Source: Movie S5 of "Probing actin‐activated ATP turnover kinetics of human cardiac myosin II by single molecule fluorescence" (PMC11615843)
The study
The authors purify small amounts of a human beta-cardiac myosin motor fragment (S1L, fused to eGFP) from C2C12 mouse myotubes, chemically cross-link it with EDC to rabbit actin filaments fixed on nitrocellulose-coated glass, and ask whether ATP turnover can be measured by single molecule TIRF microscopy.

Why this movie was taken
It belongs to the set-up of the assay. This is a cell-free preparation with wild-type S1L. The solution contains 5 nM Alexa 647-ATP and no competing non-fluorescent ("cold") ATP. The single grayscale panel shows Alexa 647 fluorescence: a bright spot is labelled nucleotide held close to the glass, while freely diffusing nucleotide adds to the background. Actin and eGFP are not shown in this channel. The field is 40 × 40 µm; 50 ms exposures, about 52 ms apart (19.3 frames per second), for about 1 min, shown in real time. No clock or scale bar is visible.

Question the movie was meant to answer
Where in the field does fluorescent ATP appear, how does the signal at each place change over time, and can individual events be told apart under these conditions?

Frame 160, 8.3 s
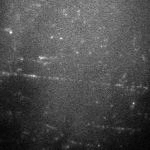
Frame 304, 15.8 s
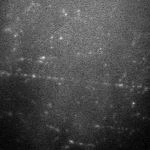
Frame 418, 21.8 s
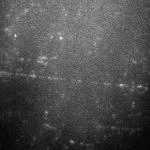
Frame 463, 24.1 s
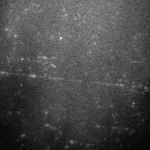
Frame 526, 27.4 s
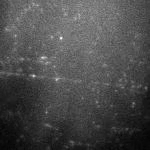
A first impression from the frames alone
The intermittent 'off-track' site may lie on an unrecognised, nearly vertical filament. Seen: a faint, thin, near-vertical streak runs through this place at 8.3 to 10.2 s. Later the intermittent site and a second spot below it light on that same line (13.7 to 15.8, 22.2, 28.0 s), and the lower spot or a vertical smear returns at 25.7, 36.0 and 56.6 to 58.3 s. Inference: sparsely decorated actin lies here, so the site is not an isolated head. That would explain its 0.2 s refill gaps by neighbouring heads rather than dye blinking, and means visits counted as off-track may partly come from hidden filaments.

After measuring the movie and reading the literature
Hidden actin filament not supported by authors' image
In this one movie, a row of glowing spots that looked like a hidden actin filament is best read as separate labelled-ATP binding sites lined up by chance: the authors' myosin image of the same field shows only faint separate specks there, and no stain for bare actin exists to close the question.

In this assay actin lies on glass carrying cross-linked myosin heads, and labelled ATP lights up wherever it is held near the surface. The first reader thought a flickering spot away from the obvious filaments might sit on an unseen, nearly vertical filament.

First, what could not be done or came out against my verdict. No actin image of this field was released, so bare actin cannot be excluded. The authors' myosin (eGFP) image has three faint specks in a near-vertical row near this place. A straight line fitted under the spots is slightly stronger than ten displaced ones (1.21 against at most 0.82), and there is unexplained excess below the lowest spot.

The row of spots is real: three steady spots with the flickering site above them. But the description fails in detail. The row is present in 28 of 28 two-second bins, not in an episode at 8.3-10.2 s, and the lower spot never leaves. The line through the three steady spots misses the flickering site by 0.6 µm. A bright illumination band and compression edges overlie the place.

Is there a line beneath the dots? A simple ridge measure gives 4.4 counts, like dim real filaments. Spots and smooth background with no line reproduce 3.7 of that. In the eGFP image real filaments are continuous, while here none of the four ATP spots has a myosin speck within about a pixel (by eye). The authors' ATP projection shows dots without a line. Alignments are no rarer than chance predicts: nine rows of four against about five expected (range 1-12), and three exact triples against 5.7.

The refill argument does not help the filament. Six of six visits fall at one point within 10-15 nm errors. At the authors' on-rates a head waits 40 s or more, so a few neighbours would rarely refill in 0.2 s and would not then stay almost silent for 31 s (inference). Short gaps occur at 28 of the 30 strongest transient off-filament sites, although threshold flicker inflates this. Whether the gaps are blinking, height changes or repeated weak binding is untested.

The authors state that myosin also adsorbs directly to the surface, and they analyse only eGFP-marked events on filaments. Their 2021 paper assigns such spots to detached myosin or contaminants. I judge the hidden filament not supported: about 10% for any sparsely decorated actin here and about 4% that it includes the flickering site. This concerns one place in one movie.

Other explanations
1. Sparsely decorated hidden filament (first reader). For: three faint eGFP specks in a near-vertical row at about (15,39), (16,45) and (15.5,53), read by eye; straight-line amplitude slightly above its nulls; excess below y=48. Against: specks do not coincide with the four Alexa spots, no continuous eGFP line, ridge floor mostly explained without a line, chance rows common, site off the line through the steady spots. About 10% for any sparsely decorated actin here; about 4% that it includes the intermittent site.

2. Illumination band and compression edges alone. For: band and 8-px grid measured; band gives 2.8 of the 4.4-count floor. Against: the steady spots are PSF-sized and also in Fig. 7b. About 5% alone; a contributor to the "smear".

3. What the intermittent site is (separate, untested). Favoured: one or two labelled nucleotides held at one place with blinking or height fluctuation (clustered visits, one centroid; one visit has fit amplitude 119 against 61-81). Against blinking: optimised buffer, bleaching or first blink 0.004 per s. Repeated weak binding or a contaminant is not excluded.

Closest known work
PMC11615843 (source, opened): same field in both channels; reports off-filament S1L and the difficulty of seeing filaments at low decoration; does not discuss this row.

PMC7806905 (Usaj et al. 2021, passages opened): nearest earlier paper. Alexa-ATP events outside filament positions are assigned to myosin detached from actin or to occasional fluorescent contaminants; photoblinking discussed. Same kind of spot; differs in skeletal HMM/S1 and surface. Nothing is left as new beyond one unexplained faint row.

PMC8476120 seen in search only, not opened. No search result described a hidden filament posing as off-track sites.

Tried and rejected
Transient streak at 8.3-10.2 s: no excess over other times. Refilling by neighbouring heads: one centroid and rates too slow. Raw ridge floor as evidence for a line: mostly reproduced without one. Precise three-point alignment as evidence: fewer seen than random. Single-spot fit at (15,43) unreliable because spots overlap; replaced by a joint fit. S6 chain test: 191 rows against a uniform null of 78, but density is strongly uneven there, so not interpretable. Actin overlay: cannot be run, no actin channel released. eGFP compared by eye only, because figure pixels could not be loaded. The 149-site list includes weak sites, in data and null alike.

